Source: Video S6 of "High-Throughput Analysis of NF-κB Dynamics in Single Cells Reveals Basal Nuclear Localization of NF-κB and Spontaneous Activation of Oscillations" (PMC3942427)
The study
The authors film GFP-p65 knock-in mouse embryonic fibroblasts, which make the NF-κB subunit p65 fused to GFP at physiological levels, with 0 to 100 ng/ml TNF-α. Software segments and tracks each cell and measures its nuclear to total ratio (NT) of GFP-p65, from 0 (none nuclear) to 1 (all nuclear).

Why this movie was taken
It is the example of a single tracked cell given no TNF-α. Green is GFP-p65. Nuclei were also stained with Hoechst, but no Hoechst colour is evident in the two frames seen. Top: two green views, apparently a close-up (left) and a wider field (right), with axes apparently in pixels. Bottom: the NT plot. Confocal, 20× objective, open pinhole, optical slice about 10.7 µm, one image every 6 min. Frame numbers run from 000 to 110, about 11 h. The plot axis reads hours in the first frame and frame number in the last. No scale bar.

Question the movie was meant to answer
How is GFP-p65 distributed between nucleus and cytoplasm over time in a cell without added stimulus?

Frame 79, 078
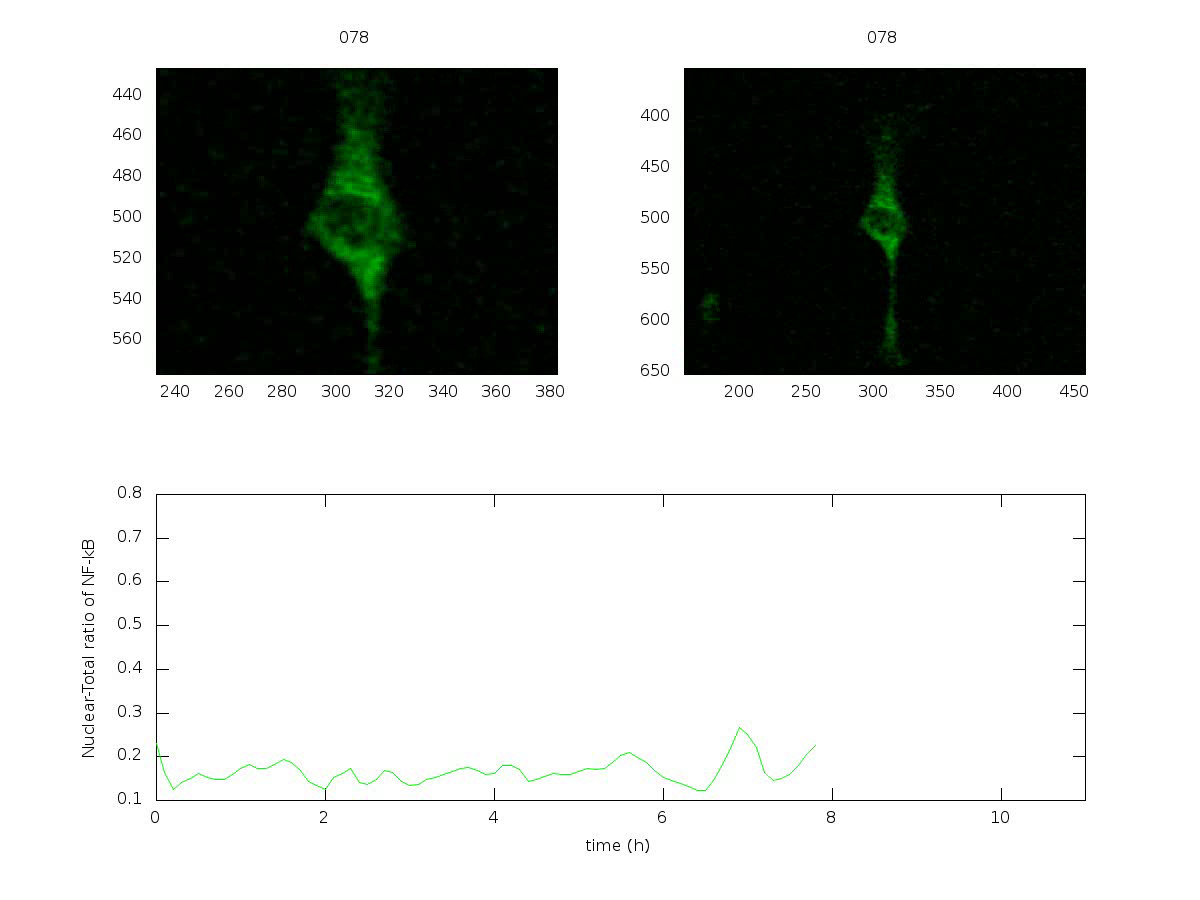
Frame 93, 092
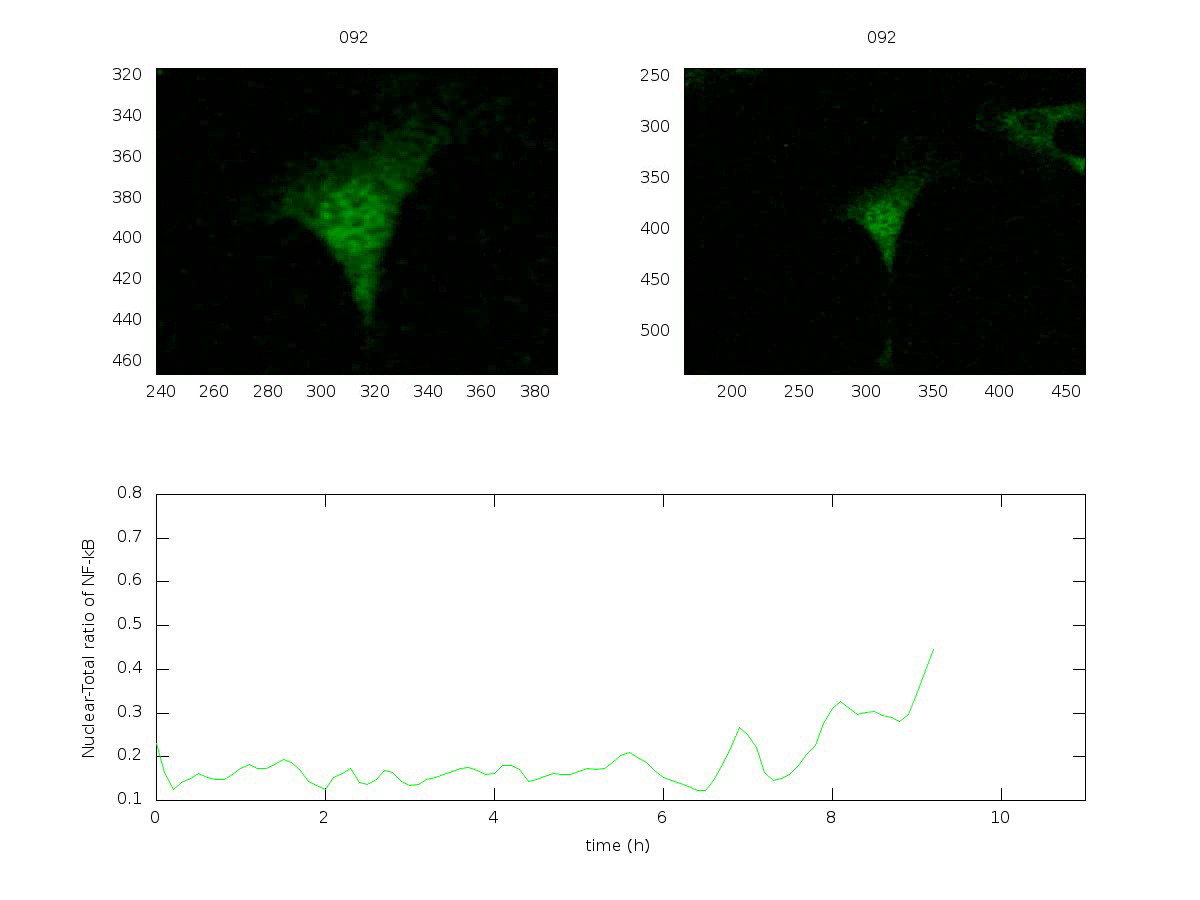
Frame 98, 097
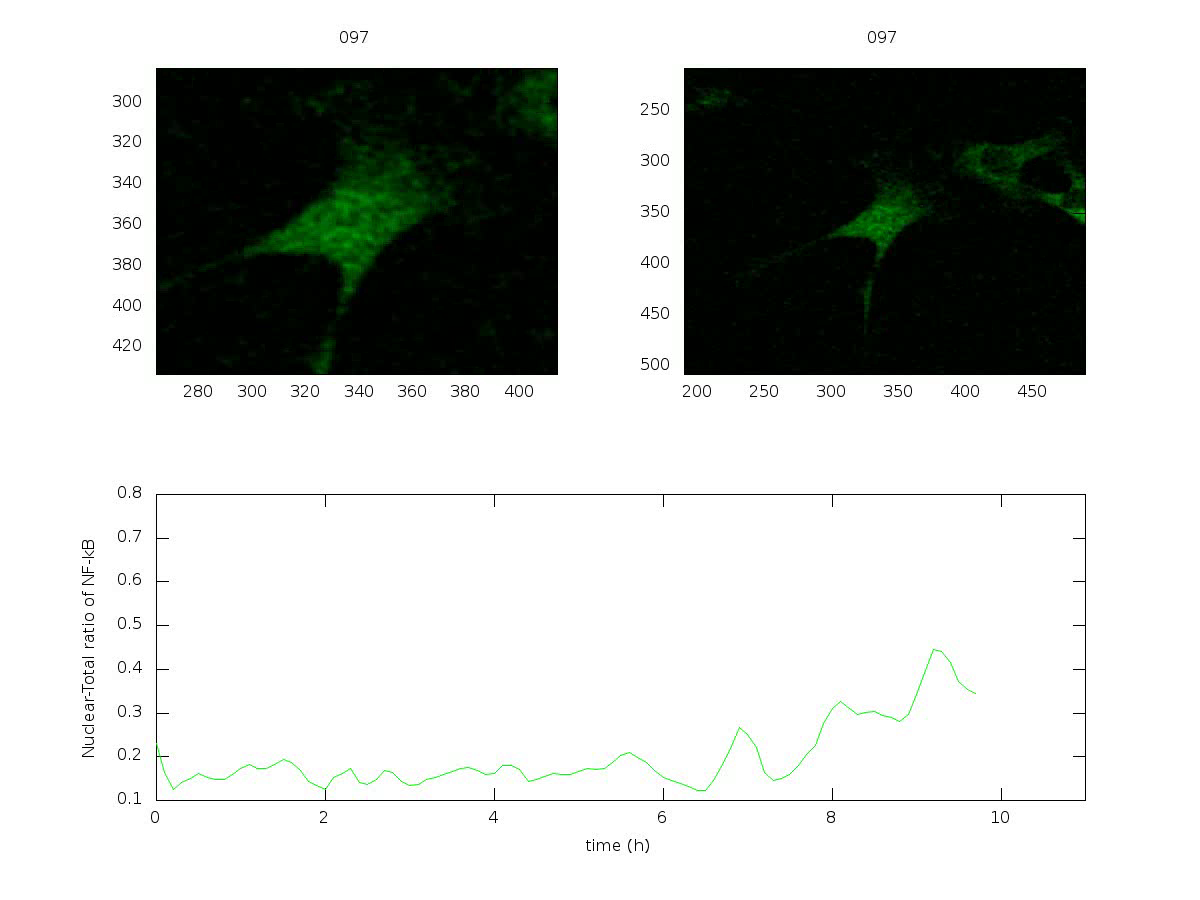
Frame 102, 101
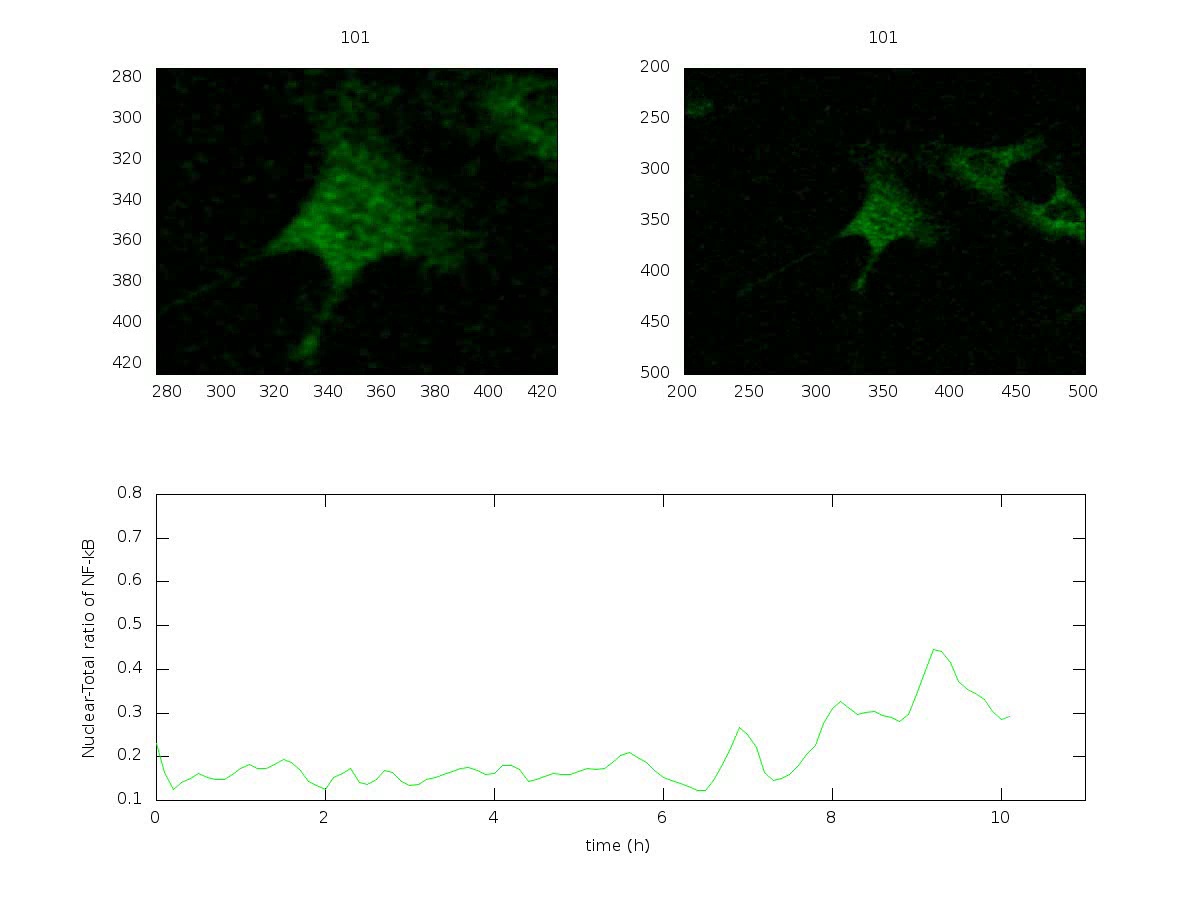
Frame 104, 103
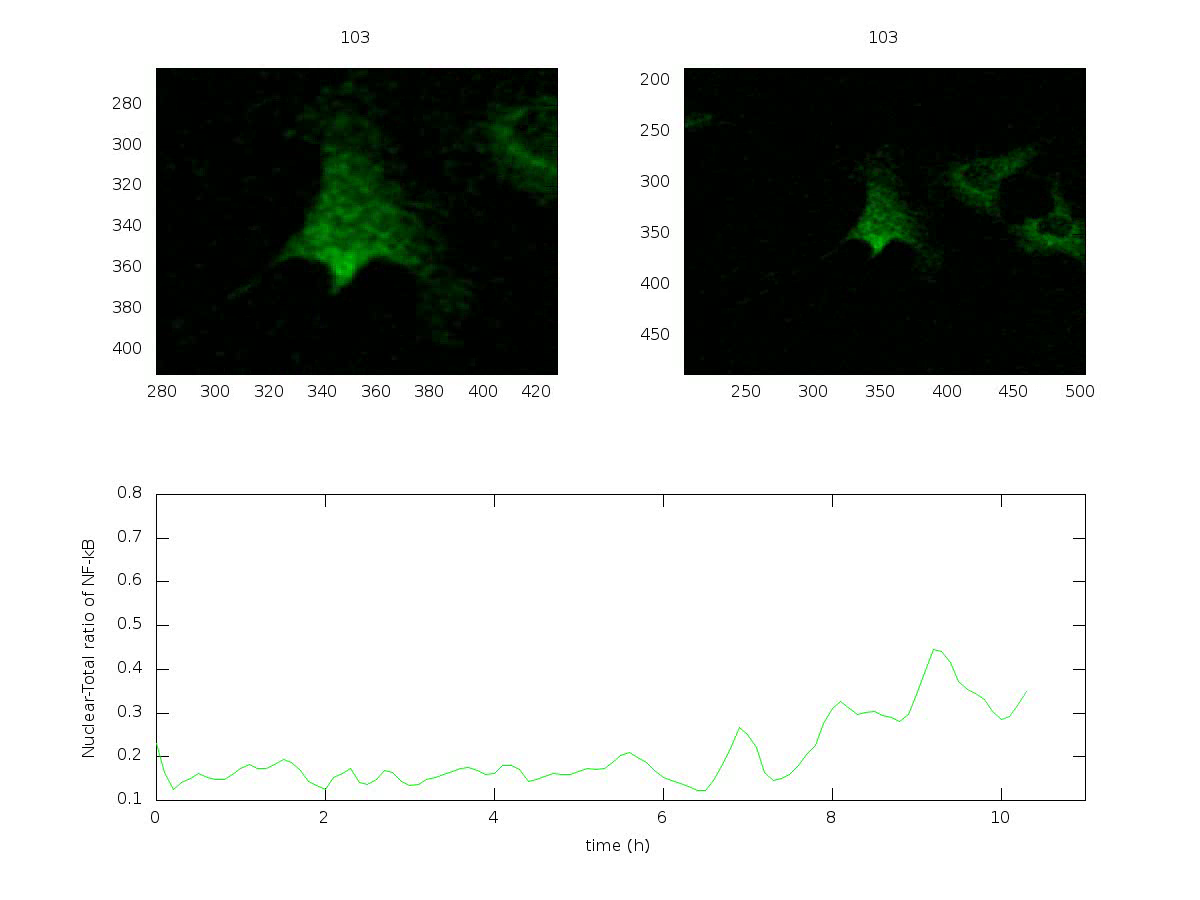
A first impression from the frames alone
P65 enters the nucleus without added TNF-α, after more than six hours of clear exclusion. Frames: until about clock 072-078 the nucleus is a dark disc with a bright rim. By 091-093 the nuclear region is brighter than the cytoplasm, with darker spots that are probably nucleoli. A similar bright domain is seen at 105-110. NT reaches about 0.445 at 9.2 h and 0.47 near 10.7 h, against 0.12-0.21 for most of the first 6.5 h. Knowledge: IκB normally holds p65 in the cytoplasm until IKK is activated, and an earlier study cited in the notes saw no translocation in untreated cells of this kind. Inference: a delayed cell-intrinsic trigger is plausible, such as basal IKK noise, self-secreted cytokine, cell-cycle phase, or slow genotoxic signalling from Hoechst plus light. The reversal of nuclear contrast is hard to explain by thickness alone. How rare this is cannot be judged from one cell.

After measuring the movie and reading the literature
P65 enters an unstimulated cell's nucleus, as reported
In one fibroblast given no TNF-α, the inflammation regulator p65 stays outside the nucleus for over seven hours and then moves in, peaking twice about 1.5 hours apart; the event is real, its trigger is unknown, and it is the spontaneous activation the paper announces and made this movie to show.

NF-κB p65 is normally held in the cytoplasm and enters the nucleus after a signal such as TNF-α. The first reader saw it enter the nucleus of a fibroblast given none. What is missing comes first: the movie has no Hoechst image and no z-stack, so the nucleus is located by the tracking, which keeps it at the centre of the close-up, and the cause cannot be tested.

In this one cell the entry is real. I compared the nucleus with the cytoplasm just around it, where the cell is equally thick. In the first 66 frames the nucleus was never brighter (0 of 66, mean ratio 0.39). Around 9.2 h it was brighter in 5 of 5 frames and around 10.7 h in 6 of 6, whichever of three ring sizes I used. Over the last third of the movie the cell's total green was nearly constant while the nuclear share rose from 0.14 to 0.35 and the cytoplasm dimmed. The wider version of the measure follows the authors' plot (Spearman 0.93) and finds the known entry, exit and re-entry in a TNF-treated cell.

Some results narrow the claim. At 8-9 h and again near 10 h the nucleus only equals its surroundings (5 of 12 and 3 of 8 frames brighter), and the cell has just contracted, so thickness may add. The small rise in the plot at 6.9 h is not nuclear excess (0 of 4). The cell's total is 20-25% higher late than in the first 66 frames. In two field movies I found no unambiguous case in a spread cell, with a weak test.

The two peaks are 1.5 h apart, the spacing the paper reports for spontaneous doublets, though one interval in one cell proves no rhythm. The authors suggest chance loss of IκBα or nearby events; a model offers self-secreted TNF. Stain and light are not excluded, since the authors compared death and division, not p65 entry. Onset coincides with the fastest move of the movie, but a similar move from frame 23 had no entry.

None of this is new. The paper's title announces spontaneous activation, section II.C cites this very movie, Figure 6 plots similar cells, and 70% of unstimulated cells show a significant peak in 15 h. The finding is real and already reported; its trigger is unknown in the paper and here.

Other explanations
Is it real? 1. Thickness/rounding alone: for, contraction in frames 79-84, and frames 80-91 and 97-104 near 1 on the strict ring; against, 11 of 11 frames in the two peaks exceed the perinuclear ring with total near constant. 0.05 as the whole story; a likely contributor at frames 69-72 and 80-91. 2. Focus, gain, bleaching: for, late total 20-25% above frames 1-66; against, a uniform change cannot reverse contrast, and the neighbour's nuclei are dark in the same late frames by eye. 0.02.
Trigger, given it is real (all untested, guesses by prior): 3. IκBα noise, the authors' idea: 0.35. 4. Autocrine/paracrine cytokine: a published model, and about 3% of unstimulated 3T3 cells secrete TNF: 0.25. 5. Hoechst plus light: death about 5% with and without stain, spontaneous peaks even in time, p about 0.2, but p65 entry without Hoechst was not measured by the authors and my S4 view was too coarse: 0.15. 6. Motility or shape: for, the largest 0.6 h displacement of the movie (70 px) starts at frame 79; against, 61 px from frame 23 came with no entry: 0.05. 7. Other, including cell cycle: 0.20.

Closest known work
Nearest, opened: PMC3942427, the source, same cell and same claim; nothing is left as new in the finding itself. PMC2747007 (matched passages opened): same knock-in fibroblasts with a no-TNF control panel; the passages returned do not discuss spontaneous events. PMC3855823 (matched passages opened): model of spontaneous oscillation by autocrine TNF, cites Turner et al. for about 20% of unstimulated SK-N-AS cells; differs in cell type and method. PMC4380925 (matched passages opened): nuclear NF-κB depends on shape and protrusion with and without TNF in breast cells; different cells, not this event.

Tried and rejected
6.9 h bump as nuclear entry: rejected, 0 of 4 frames above 1 on the strict ring. Frame 71 N/C: off-centre. 'Above 1 in every frame from 80': true only against the wider cytoplasm, not the perinuclear ring, so narrowed. Whole wide-panel sum: includes a neighbour, replaced by the connected cell. S1/S2 automatic count: dominated by rounded or touching cells, not used as a rate. Migration as the trigger: an equally fast move without entry. S4 as a phototoxicity test: too coarse.

